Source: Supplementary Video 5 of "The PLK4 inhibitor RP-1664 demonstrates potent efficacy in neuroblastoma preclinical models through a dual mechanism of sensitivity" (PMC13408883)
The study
The authors test RP-1664, a drug that inhibits PLK4, the kinase that controls centriole duplication, in neuroblastoma cells and in non-cancer control cells. Earlier work had shown that partial PLK4 inhibition can give cells extra centrosomes.

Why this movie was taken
It is one of the drug-treated examples of the 'normal' control cells, human RPE1-hTERT Cas9 TP53 wild-type cells. The supplement says RP-1664-treated; the matching figure legend gives 50 nM. Drug was added 24 h before imaging and kept on. Live dyes label microtubules (SPY555-Tubulin, yellow) and DNA (SPY650-DNA, red); centrosomes have no marker of their own. Single field, confocal high-content microscope, 40x water objective, 37 °C. The methods give one image every 4-5 min over about 6 h; this file has only 15 frames, so it is probably an excerpt. No clock or scale bar is visible in the frames seen, and the pixel size is not stated.

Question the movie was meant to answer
How do these control cells go through mitosis under low-dose RP-1664, in terms of spindle shape and the way the DNA is separated?

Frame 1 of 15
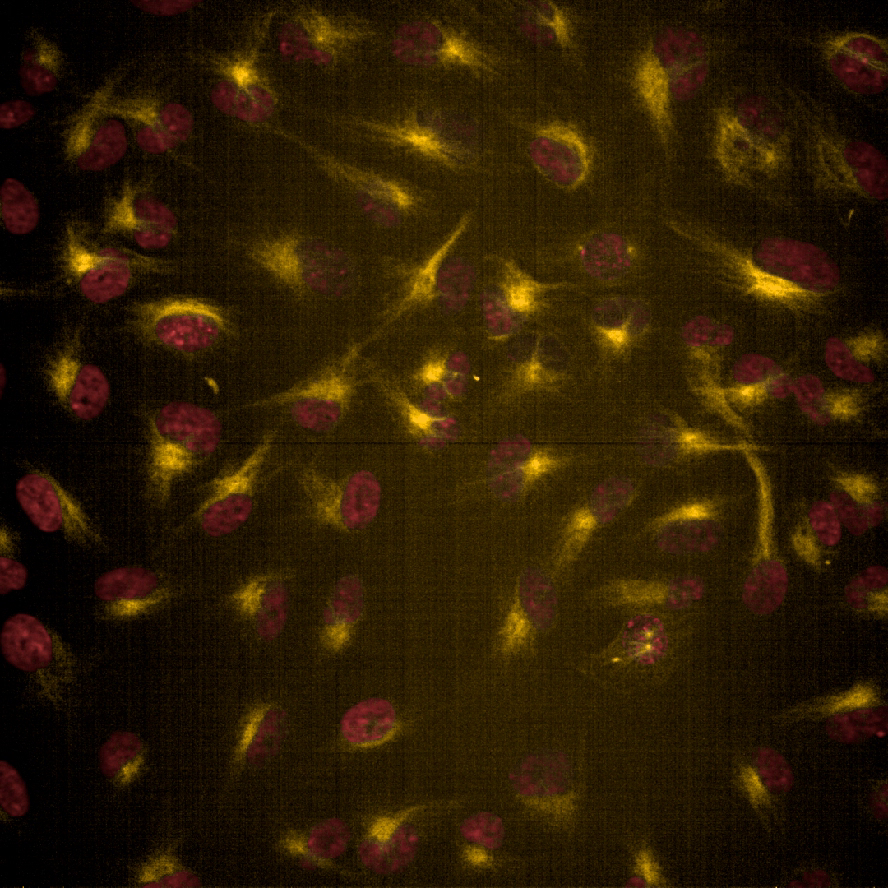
These RPE1 cells divide by a centrosome cycle that RP-1664 targets. PLK4 licenses each centriole to build one copy per cycle, so a cell normally enters mitosis with two centrosomes; these move apart, nucleate microtubules and become the poles of a bipolar spindle that pulls sister chromatids into two equal sets. After 24 h of partial PLK4 inhibition, centriole number may be wrong: strong loss of PLK4 activity depletes centrioles, whereas earlier work found that partial inhibition can yield extras. The movie tests whether spindles still become bipolar and split the DNA cleanly.

Most cells are in interphase, with a smooth nucleus and microtubules concentrated beside it, consistent with an active perinuclear organising centre. Two cells look close to mitosis. Above the centre, one has granular, probably condensing DNA flanked by two small tubulin foci on opposite sides, as expected for separated centrosomes in prophase. Lower right of centre, another has clumped DNA and more than two bright foci with short fibres, which suggests several microtubule-organising sites; without a centrosome marker, these could be extra centrosomes, fragments or acentrosomal asters. A few interphase cells have lobed or clustered nuclei, possibly from earlier faulty divisions, but their history was not filmed.

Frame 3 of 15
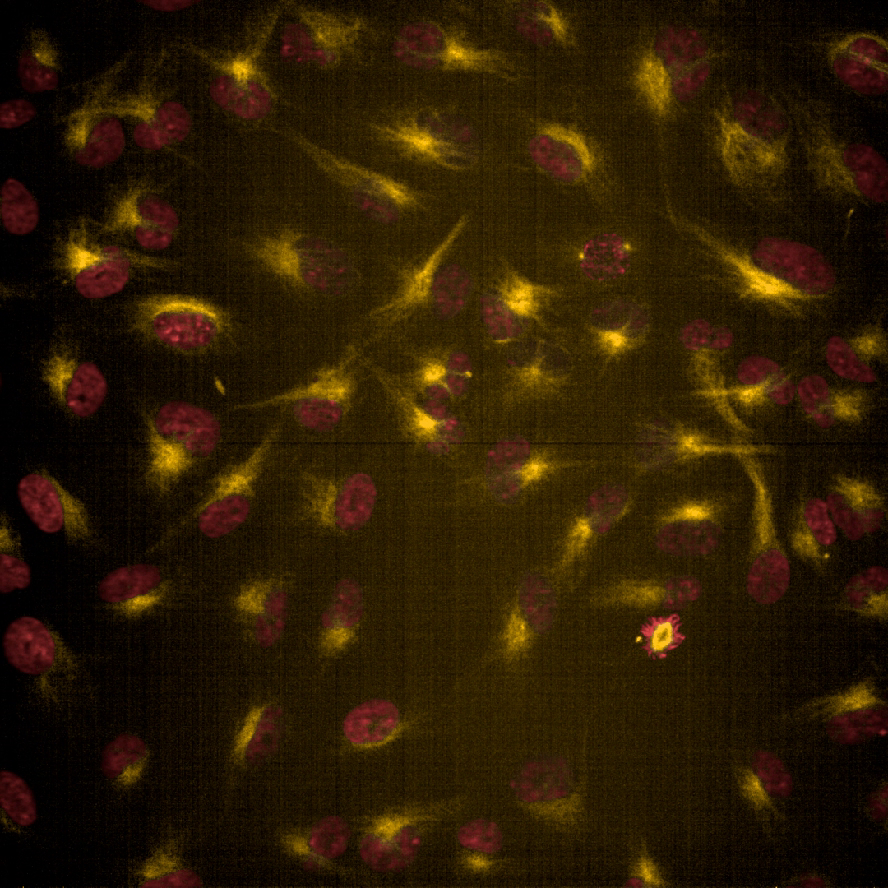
The cell lower right of centre has entered prometaphase: its nuclear envelope has very probably broken down, letting microtubules reach the chromosomes. Its DNA first condensed into clumps around the central tubulin foci, then resolved into chromosomes whose arms point outward around a dense, hollow oval of microtubules. The fine cytoplasmic fibres vanished as tubulin concentrated in the oval, consistent with the interphase array being dismantled and the spindle growing. In other cells, such a chromosome rosette is a normal early stage, with arms pushed outward while kinetochores attach, so this is not yet an error.

One tubulin focus, present since the start, remains outside the chromosomes and separate from the main spindle. It could be an extra pole, which PLK4 inhibition might explain, but could equally be an acentrosomal aster or a fragment. Final pole number is undecided.

The cell above centre is advancing through prophase more slowly: its chromatin is more sharply condensed between two opposed foci, with no spindle yet.

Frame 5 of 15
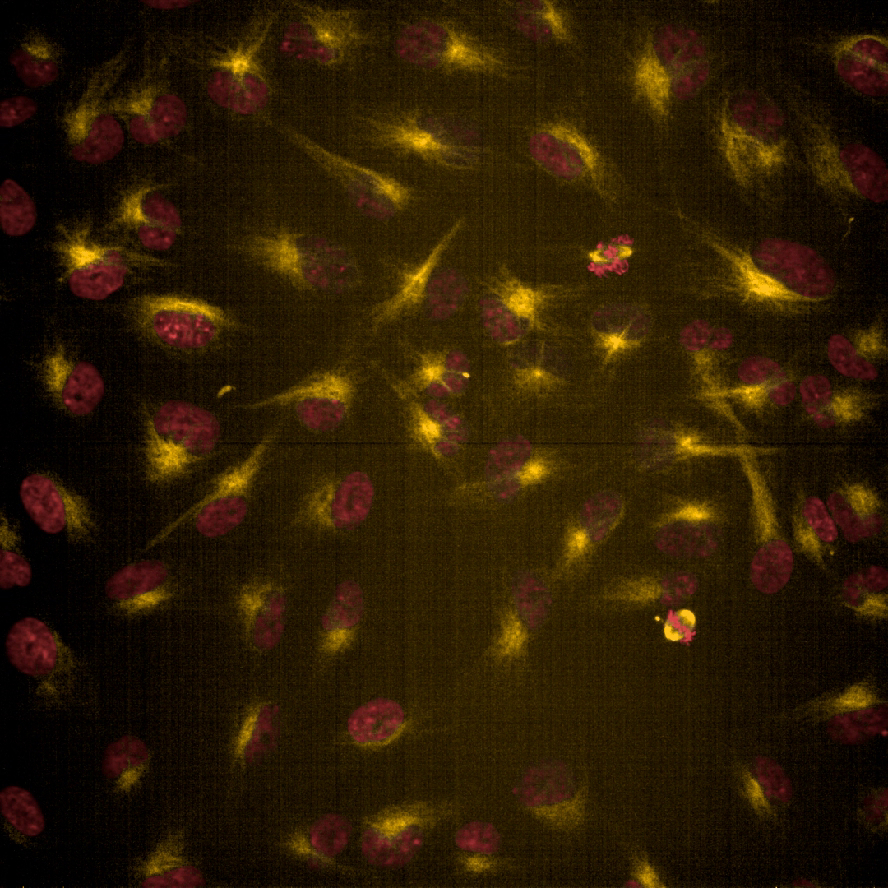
The cell lower right of centre has turned its rosette into a bipolar, metaphase-like spindle. Its hollow tubulin oval opened toward two ends, and two broad half-spindles now face each other across a diagonal chromosome band. Kinetochores have probably captured microtubules from opposite poles, with motors and microtubule turnover drawing chromosomes to the equator. Arms still stick out at the band's edges, so alignment may be incomplete; the DNA has not split. The small tubulin focus stays outside and has not built a visible third half-spindle. That weakens the case for an active extra pole, though an inactive centrosome or a fragment remains possible.

The cell above centre kept its condensed chromatin between two opposed foci, then abruptly entered prometaphase: tubulin now fills patches among clumped chromosomes. Nuclear envelope breakdown probably occurred in this last step, giving microtubules access. Its two main tubulin masses favour bipolarity, but chromosomes are not yet aligned.

Both cells can therefore start organising two-sided spindles under the drug; clean separation remains untested.

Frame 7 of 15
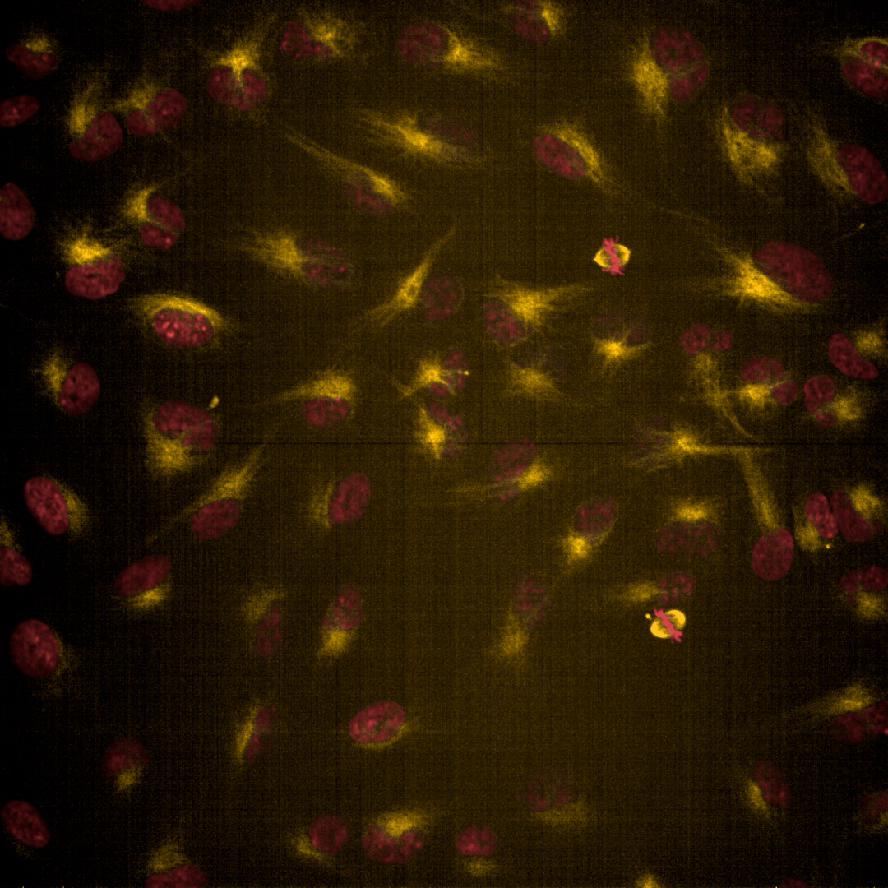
The cell above centre has assembled a bipolar spindle quickly, going from clumped prometaphase chromosomes to a metaphase-like band in two frames (about 8-10 min if the stated interval holds). Its tubulin first formed a spindle with two tapered ends while chromosomes still bulged around its middle. The chromosomes then drew into a compact band across it, with some arms still projecting. Each end probably gathers microtubules at one focused pole, though a pole could hide clustered centrosomes.

The cell lower right of centre stays in metaphase: its plate is straighter and its spindle has turned slightly, but the DNA has not split. The spindle checkpoint may be awaiting final attachments, although this pause is not clearly abnormal. Its half-spindles are broad and blunt, unlike its neighbour's, which could reflect weakly focused poles or a tilted view. The small outside focus moves with this spindle, so it probably belongs to the cell, but it still builds no third half-spindle.

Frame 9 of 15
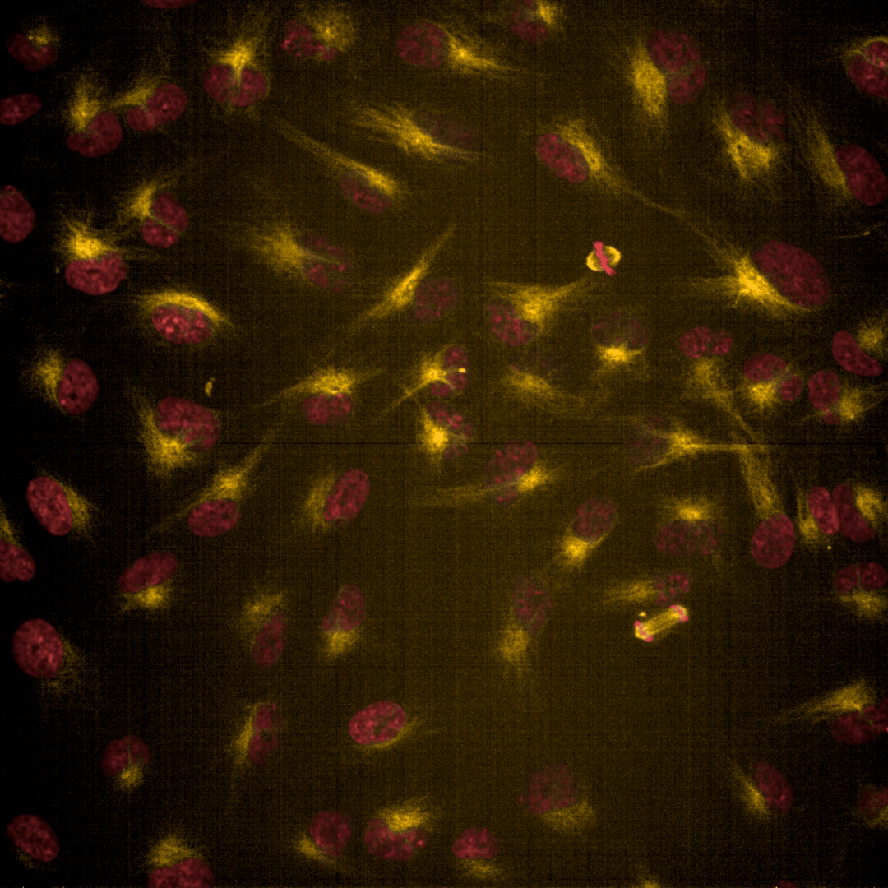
The cell lower right of centre has passed its spindle checkpoint and separated its DNA in two directions. One frame after the last intact plate, its DNA had parted into two groups close to the half-spindles. By the next, these sat at opposite ends of a long array of parallel microtubules, as in late anaphase. Loss of cohesin probably freed the sister chromatids, kinetochore fibres drew them poleward, and sliding midzone microtubules then pushed the poles apart. No DNA is obviously left between the sets, although a small lagging piece could be missed. Each set looks patchy around its polar tubulin, perhaps because the chromosomes curve around a broad pole. The small outside focus attracted no visible DNA, so it did not act as a third pole.

The cell above centre remains in metaphase with a tighter, straighter plate. Its spindle ends now look rounder too, so blunt ends alone are weak evidence of a pole defect.

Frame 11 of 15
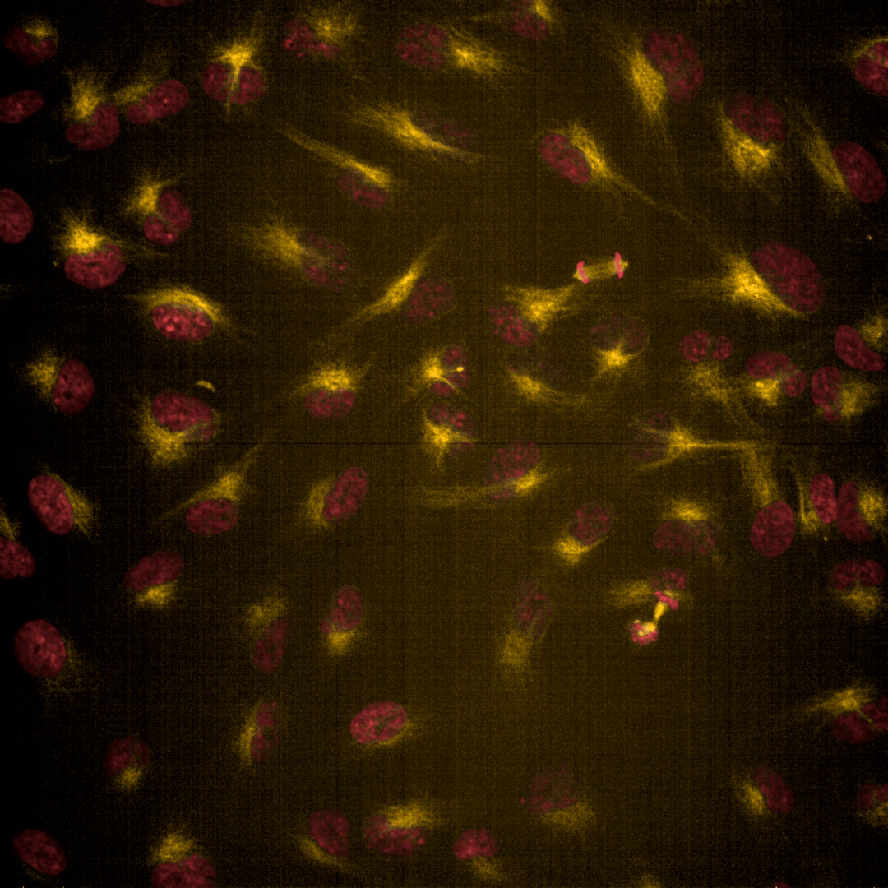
The cell above centre has now also passed its checkpoint and divided its DNA in two directions. Its plate split into two parallel sets one frame after the last intact plate, and by the next frame these were compact bars about two and a half times as far apart, joined by long midzone microtubules. Chromosome-to-pole movement was probably followed by spindle elongation. No bridge or lagging DNA is obvious, and small tubulin tufts beyond the bars fit two focused poles.

The cell lower right of centre has moved into cytokinesis. Its parallel midzone pinched into an hourglass, then a narrow dense bar between the daughters, probably as an actomyosin furrow, unlabelled here, squeezed the microtubules together. Abscission is not shown. Its DNA sets, patchy two frames ago, first drew into compact bars much like its neighbour's; one frame later the upper set was still a bar, while the lower one had opened into a curved patch around a tubulin mass. That makes a lasting pole defect less likely: the lower daughter may simply be turning so that its DNA is seen end-on, although a broad or multi-focus pole remains possible. The small outside focus stayed at the edge of the lower daughter's DNA, so that daughter probably inherits it.

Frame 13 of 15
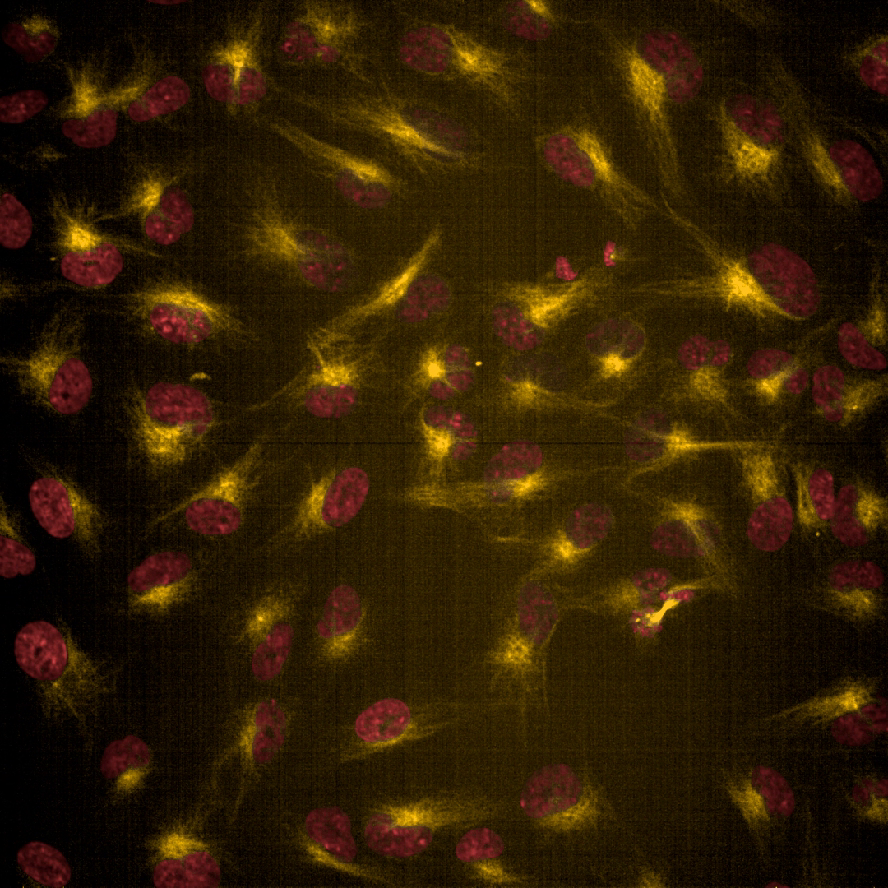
The cell above centre is entering telophase: its two DNA sets have moved about a quarter farther apart, and one has thickened from a flat bar into a compact, rounder clump while the other is still bar-like, with no DNA visible between them. Its midzone microtubules have dropped out of view unevenly: one frame ago only a stub beside one daughter, with that daughter's polar tuft, was still clear, and now only a small polar tuft remains. A division axis tilted out of the optical section explains this one-sided loss better than disassembly, which this movie cannot exclude; a general fall in tubulin signal is unlikely because its neighbour's bridge stayed strong. In the last step fine fibres also sharpened across the interphase cells, as if focus moved toward the substrate. Furrowing in this cell therefore cannot be judged.

The cell lower right of centre keeps a dense tubulin bridge between its daughters, now tilted as the pair reorients. Its DNA is dimmer and more broken up, probably decondensing as CDK1 targets are dephosphorylated. Whether each set will merge into one nucleus or stay lobed is unclear, partly because an interphase nucleus overlaps the upper daughter. The small tubulin focus could not be told apart for one frame; a similar focus now lies among the lower daughter's DNA patches and is probably the same one. Neither division has visibly reversed, but abscission is not shown.

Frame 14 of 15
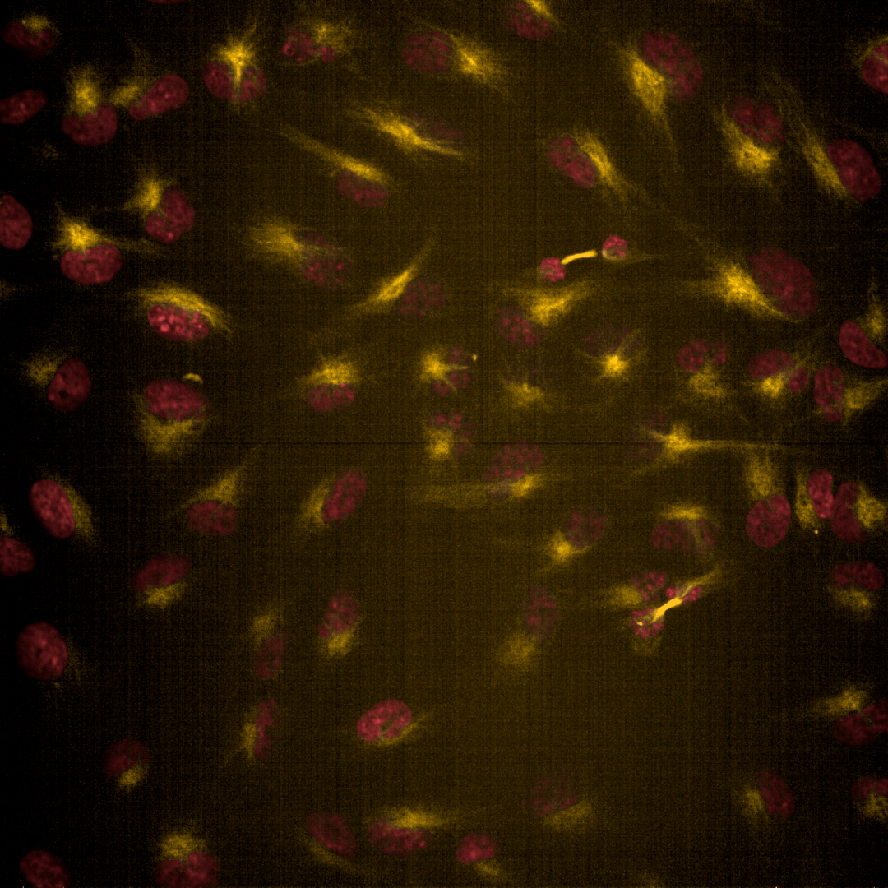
The cell above centre is in cytokinesis: a slender, slightly curved bar of dense tubulin now runs between its two daughters, so the midzone has been gathered into an intercellular bridge, probably by an actomyosin furrow. Fine fibres have blurred in the interphase cells at the same time, as expected if focus rose off the substrate, so the bridge probably formed earlier, out of the optical section. The DNA sets are about 40% farther apart than one frame ago, and each is now a larger, rounder mass, consistent with early decondensation and a nucleus re-forming. One of them curves around a patch of tubulin, so DNA wrapped around polar microtubules is not peculiar to the other dividing cell.

The cell lower right of centre keeps its bridge, but its daughters' DNA is still in several patches, the lower set ringed around tubulin. Tubulin now extends outward beyond both daughters, probably as interphase arrays regrow. Six frames after the split (about 24-30 min at the stated interval) neither daughter has a smooth single nucleus. Nuclei in untreated dividing RPE1 cells of this study can also still be lobed at this stage, so this does not establish missegregation or lasting nuclear fragmentation. A small tubulin focus, probably the one followed since the start, lies among the lower daughter's DNA patches.

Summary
RPE1 cells build a microtubule spindle to capture chromosomes and pull sister chromatids apart; PLK4 sets how many centrioles are available to form its poles. The last frame repeats the one before, so the excerpt holds 14 time points, about 52-65 min at the stated 4-5 min interval, and follows two divisions. The lower-right cell began with condensing DNA around two central tubulin foci, with a third outside. It formed a chromosome rosette by about 8-10 min, a bipolar metaphase-like spindle by 16-20 min, and separated its DNA at about 28-35 min. By 40-50 min its midzone had become a dense bridge, probably through actomyosin furrowing. The cell above centre began with two opposed foci and entered prometaphase at about 16-20 min. It had a plate by 24-30 min, split it at about 36-45 min, and had a visible slender bridge by 52-65 min; the bridge may have formed earlier, out of focus. Its daughters' DNA rounded up, while the lower-right pair's stayed patchy. Neither pair was seen to complete abscission. The other cells apparently stayed in interphase.

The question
Partly. Both RPE1 cells that divided under low-dose RP-1664 used bipolar spindles (frames 5, 7 and 9) and separated their DNA into two sets, without an obvious bridge, lagging chromosome or third DNA set (frames 9 and 11). A multifocal start was therefore compatible with a two-way division. The lower-right cell's rosette, rounded half-spindles, DNA curved over the poles and lobed daughters all have counterparts among untreated cells in Video 3, so they are weak evidence of a drug effect. Bipolar division is not the only outcome under the drug: in Video 4, also RP-1664-treated RPE1, one cell built three poles and split its DNA three ways, while another with three early foci became bipolar. Two cells give no rate, and without a centrosome marker or DNA counts the movie cannot establish centrosome number or equal chromosome shares.

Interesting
1. The lower-right cell had multifocal tubulin early, then patchy anaphase DNA that tightened into bars before the lower daughter's DNA opened into a ring. Clustered extra centrosomes might broaden its poles, but tilt fits too: one half-spindle looked much dimmer than the other as the DNA split, and untreated daughters can also be lobed. Confidence in a defect is low. Test with centrin and pericentrin labelling, z-stacks and longer tracking with a nuclear-envelope marker.

2. A small tubulin focus closed in on that cell's spindle during the first frames, losing about a third of its distance, then kept a nearly constant distance as the spindle moved, as if tethered. It attracted no visible DNA and reached the lower daughter's edge. It could not be told apart in frame 12, so the focus among that daughter's DNA at the end is only probably the same. It could be an inactive extra centrosome, an acentrosomal aster, a fragment or a midbody remnant; small isolated tubulin specks also occur beside interphase nuclei, including in an untreated cell. Live centrin with γ-tubulin, then correlative electron microscopy, would identify it.

3. Several interphase nuclei stay lobed or clustered next to dense microtubules. Earlier missegregation could cause this, but microtubules pressing into the nucleus could as well, and some untreated nuclei are lobed too. The shapes are clear; the cause is a guess. Test with lineage imaging, counts against untreated fields, and brief microtubule depolymerisation to see whether nuclei round up.

